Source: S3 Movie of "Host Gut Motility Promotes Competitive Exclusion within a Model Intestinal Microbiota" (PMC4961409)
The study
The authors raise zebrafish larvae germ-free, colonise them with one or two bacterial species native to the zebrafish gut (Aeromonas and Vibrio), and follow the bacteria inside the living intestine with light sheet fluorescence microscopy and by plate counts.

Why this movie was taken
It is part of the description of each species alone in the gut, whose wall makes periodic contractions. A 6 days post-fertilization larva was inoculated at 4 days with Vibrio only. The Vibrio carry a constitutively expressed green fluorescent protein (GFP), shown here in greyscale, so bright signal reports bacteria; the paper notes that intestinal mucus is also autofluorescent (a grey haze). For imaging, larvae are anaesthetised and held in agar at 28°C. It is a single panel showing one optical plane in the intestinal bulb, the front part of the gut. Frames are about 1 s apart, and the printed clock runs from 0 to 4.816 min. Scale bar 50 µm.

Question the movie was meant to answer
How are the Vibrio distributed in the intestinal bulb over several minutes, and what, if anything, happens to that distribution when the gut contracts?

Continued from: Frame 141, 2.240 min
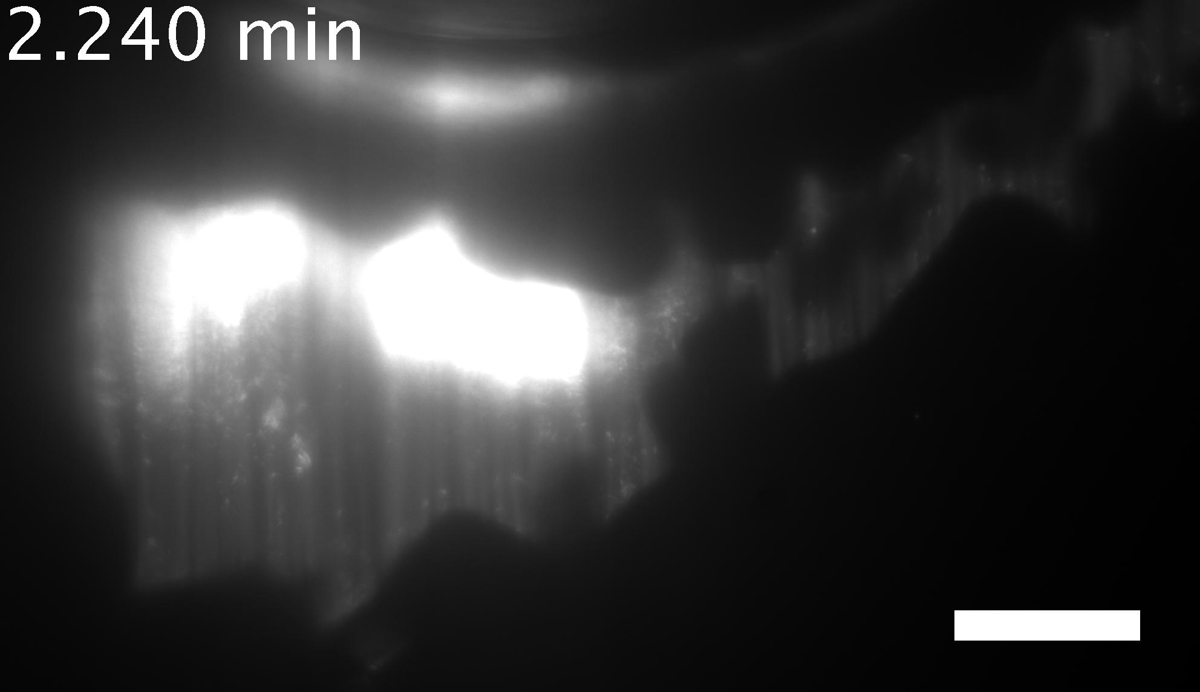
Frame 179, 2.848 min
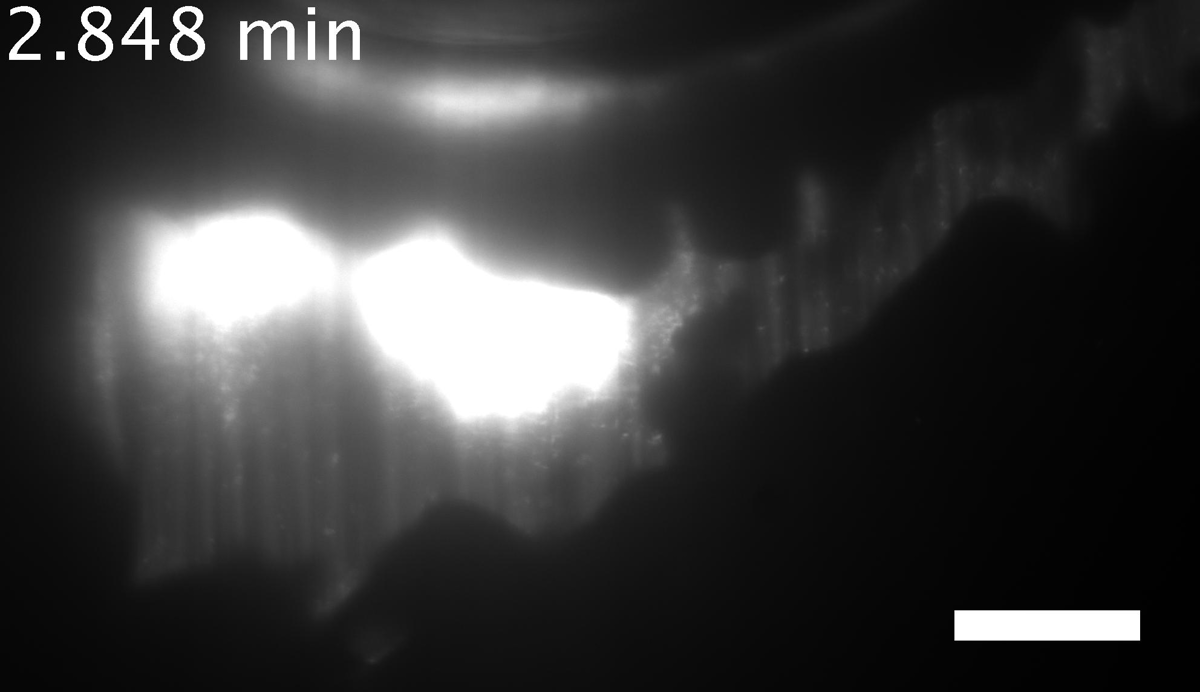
The Vibrio gather into a larger dense mass while the gut's waves weaken, so stirring is not dispersing them. The far passage narrows at about 2.32, 2.51 and 2.69 min, still about 11–13 s apart and far end first, but less completely each time. The last narrowing hardly reaches the middle, and the passage is wide open at 2.848 min.

In the first of these waves the crowd's edge withdraws only about 5–10 µm. At 2.544 min its edge lies roughly 15 µm nearer the mouth and barely withdraws, and at 2.69 min it does not move. Weaker waves are the simplest reason, though a bulkier, better-lodged mass could add to it. By 2.848 min the crowd reaches about 10 µm further both toward the mouth and into the lumen than at 2.240 min. The second patch sends a grainy lobe about 20 µm into the lumen around 2.40 min and has pulled it back by 2.544 min; it then broadens until the dim gap between the patches nearly closes.

The mid-lumen cluster is no longer visible and fewer separate points remain there, but these were probably too few to supply the growth. Swimming or flow from other depths probably added cells, and blurred glow may enlarge the apparent area. Grainy Vibrio reach the mouth and points dot the passage, perhaps a slight leak, but the bulk stays.

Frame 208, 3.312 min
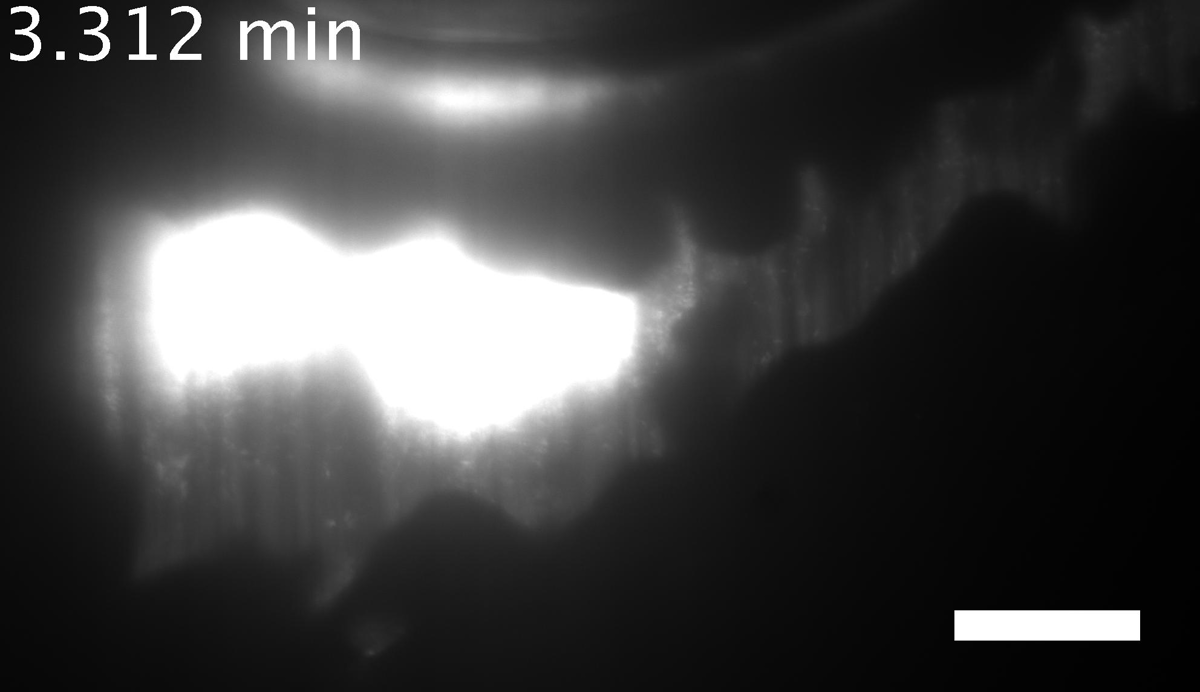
The gut's waves die away, yet the Vibrio crowd keeps growing. Only two faint narrowings mark the old rhythm at the far end of the passage, near 2.90 and 3.10 min. Neither closes it or reaches the mouth, and none follows by 3.312 min.

The main crowd no longer swings, and its passage-facing edge stays within a few micrometres of its position at 2.848 min. The second patch grows by about three quarters, its lumen-facing edge advancing about 14 µm. It joins the main crowd over the fold crest just before 3.0 min. The bridge is nearly 20 µm thick at first, thins to about 8 µm near 3.07 min as the notch deepens, then thickens to roughly 25 µm by 3.312 min, so the join forms, loosens and re-forms.

Growth with so little pumping weakens my idea that contraction-driven flow supplies the cells. Swimming Vibrio probably gather here, and grainy signal along the lumen-facing edge fits loose cells at the margin; separate points in the open lumen beside the crowd about double by the end. Slow drift of an existing mass into the plane remains possible, though the wall folds hardly shift, and saturated glow may exaggerate the merger. No bulk expulsion is visible.

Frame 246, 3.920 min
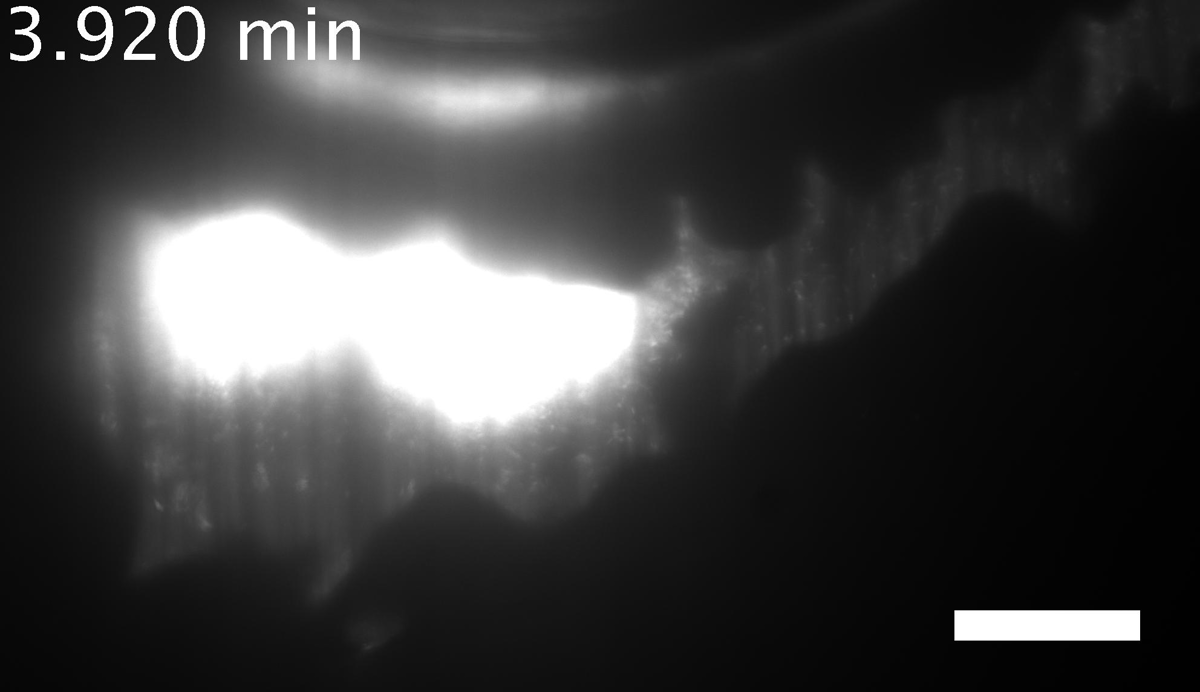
The Vibrio crowd has stopped growing steadily but keeps reshaping its free edge while the gut is quiet. No second in these 36 s shows the passage closing, so the rhythm is intermittent rather than continuous.

The crowd's wall-facing outline and passage-facing edge hardly move, but its lumen-facing edge shifts by about 8 µm both ways. A tip projects into the lumen at 3.520 min, then flattens as the notch between the merged patches fills. The bridge thickens from about 20 to just over 30 µm by 3.712 min, then thins again as the notch reopens by 3.920 min. Swimming Vibrio probably join, leave and rearrange along this margin, keeping the crowd dense but fluid, though slow flow or movement through the plane could look similar.

Separate points stay about as common in the passage as before. Few of them hold their place from one second to the next, and they show no clear shared drift while the wall is still. Individual swimming explains this better than flow, although cells crossing the plane cannot be followed. They are probably loose cells around the crowd, with still no bulk expulsion.

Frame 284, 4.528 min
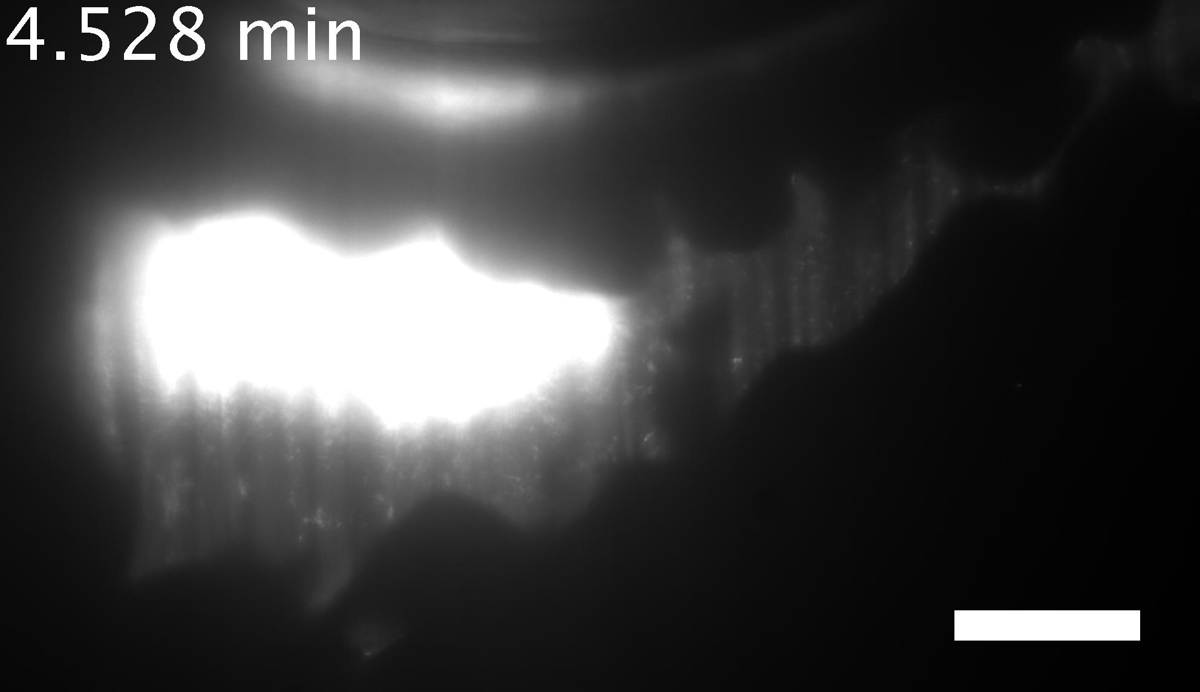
The gut has resumed squeezing after its pause, and its waves move the Vibrio crowd only slightly. The far passage narrows at 4.112 min, more weakly at 4.336 min, and by 4.528 min is pinched to a thin strand with lumen open on both sides, so the earlier spacing of about 12–13 s is back. This fits a ring of muscle contraction, though its direction is not resolved here. The crowd's passage-facing edge retreats about 7–10 µm after the first wave and recovers by 4.256 min, does not clearly move in the second, and has retreated about 5 µm at 4.528 min, when the pinch has not reached the mouth. Small shifts fit incomplete narrowing, and a bulkier mass may also resist.

The crowd's lumen-facing edge changes more. The notch deepens by 4.128 min, fills by 4.320 min and is only slightly indented at 4.432 min; the bridge ends nearly 40 µm thick, against about 23 µm at the start. A loose cluster gathers in the open lumen near the opposite wall, clearest from 4.19 to 4.27 min, then thins out where it lies as the notch fills. It does not visibly travel to the crowd, so swimming cells or flow from other depths probably filled the notch.

Grainy Vibrio at the mouth fade, return and fade again, consistent with back-and-forth movement. Bulk expulsion is still not visible.

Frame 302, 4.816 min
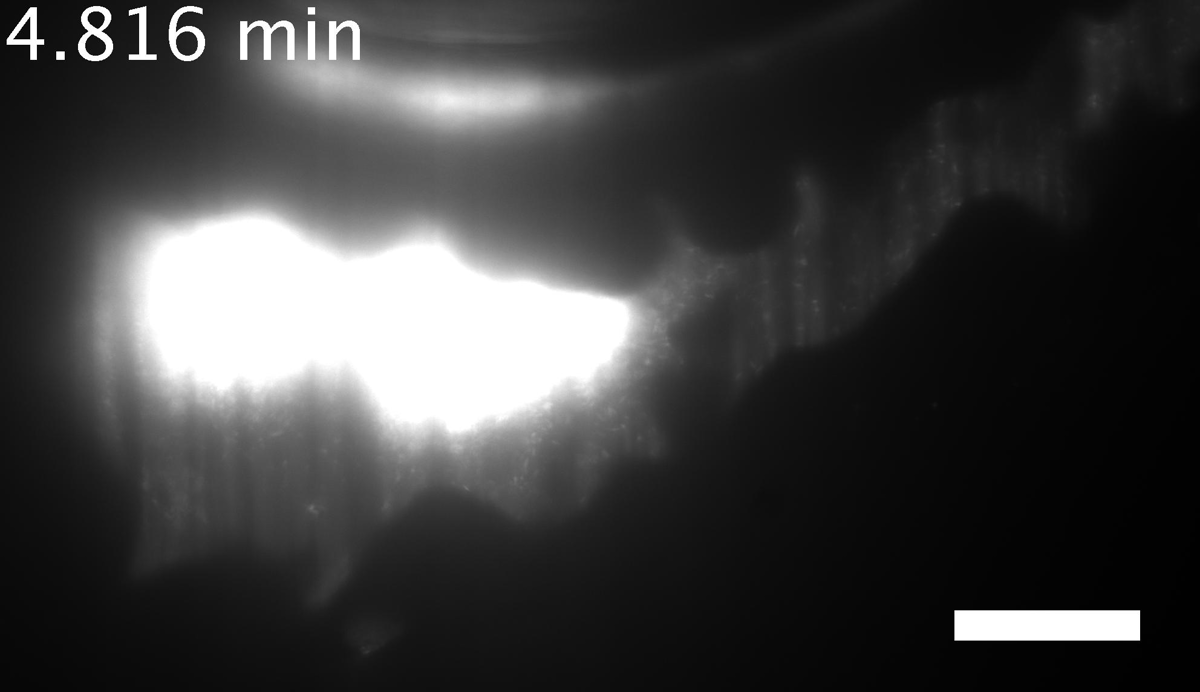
The gut finishes one wave and begins another about 12–13 s later, so its earlier rhythm has returned. The pinch moves from the far passage at 4.528 min to its middle by 4.576 min and leaves the far part open by 4.624 min, which settles the direction left unresolved last time: toward the bulb. As it nears the mouth, the Vibrio crowd's passage-facing edge thins to grainy signal over about 10 µm, then refills within 3 s. The middle passage narrows again at 4.768 min and is open by 4.816 min.

The notch between the merged patches deepens again, and the bridge thins from nearly 40 to just under 30 µm, so that thickening was reversible. The larger lobe's lumen-facing tip shifts about 12 µm toward the passage, probably through swimming and flow together.

Over nearly five minutes, Vibrio in this plane have gone from scattered cells and haze to a dense but fluid crowd with loose cells around it. Contractions repeatedly deform its edge, yet the bulk stays in the bulb. Fast refilling suggests motility helps, but single cells cannot be tracked well enough to prove it. In other larvae, non-motile and non-chemotactic Vibrio clump and are expelled, whereas swimming wild-type cells hold the front of the gut (PMC7112236).

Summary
The gut squeezes in waves that run toward the bulb, and Vibrio persist by crowding beside one folded wall. At 0.000 min mostly scattered cells and haze fill this plane. A dense crowd, perhaps with mucus, appears there by 0.752 min, far too fast for division. Cells probably swam in or were carried from other depths.

The waves recur about every 13 s from the first, at 0.128–0.160 min. Clearly resolved ones narrow the far passage before its nearer part. They vary in strength: most before 1.4 min fade short of closing the mouth, those from 1.488 to about 2.13 min are strongest, and they then weaken to faint narrowings near 2.90 and 3.10 min. Strong waves push the crowd's edge back by about 33 µm at 1.504 min, 17–20 µm near 1.73–1.76 min and 13–15 µm in the next two, and it rebounds within seconds as the passage reopens. Backflow and recoil probably drive this sloshing.

For almost a minute, until about 4.1 min, no closure is seen. Growth nevertheless continues as the waves fade, to about 3.4 min, and two patches merge over a fold crest by about 3.0 min. Squeezing resumes at 4.112 min, moving the edge less than before. At 4.816 min the merged crowd remains, with loose cells around it and in the passage.

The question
The movie answers this partly. Vibrio form a dense, deformable crowd against one wall of the bulb, surrounded by separate cells. Contractions displace and reshape the crowd, but the effect is brief: the edge withdraws at 1.488–1.504 and 1.728 min, then partly or largely recovers at 1.568 and 1.824 min. No bulk expulsion is visible, and the crowd covers more of this plane at 3.312 and 4.816 min than at 1.488 min.

Saturation, a single plane and frames 1 s apart leave three things unresolved: total numbers, slow loss of cells, and how far swimming or flow refills the crowd. In the quiet minute, loose cells in the passage rarely hold their place for a second and show no clear shared drift, which favours swimming. In other larvae, bright signal at the front of the gut was a stable mass of motile Vibrio too dense to resolve, and non-motile or non-chemotactic mutants clumped and were expelled (PMC7112236). Motility is therefore a likely cause here, but this movie does not test it.

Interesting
1. *Intermittent waves toward the bulb.* The passage closes from its far end at 0.128–0.160, 1.648–1.728 and 4.528–4.624 min, and the waves fade out and return in between. Such backward waves could return bacteria to the bulb. I am confident of the direction and of the pause in this plane, not of its cause. Imaging wall motion along the whole gut, with enteric nerve activity blocked, would test whether nerves set the pause.

2. *A crowd that favours particular folds.* It stays against the same wall throughout and keeps growing as pumping fades. Mucus, slow flow or attraction to a local chemical could hold it; I am unsure which. Volume imaging of sparsely labelled cells with mucus staining, in wild-type and chemotaxis-mutant Vibrio during the same waves, would separate these.

3. *Weaker displacement once the crowd is larger.* The edge retreats about 33 µm at 1.504 min but only 5–10 µm at 4.1–4.7 min. Bulk could improve retention, but the later waves are clearly weaker: the lumen next to the mouth nearly closes at 1.504 and 1.728 min, yet its signal falls by only about 30% near 4.58 min. Confidence that size matters is low; tracer beads could relate displacement to measured flow and crowd volume.

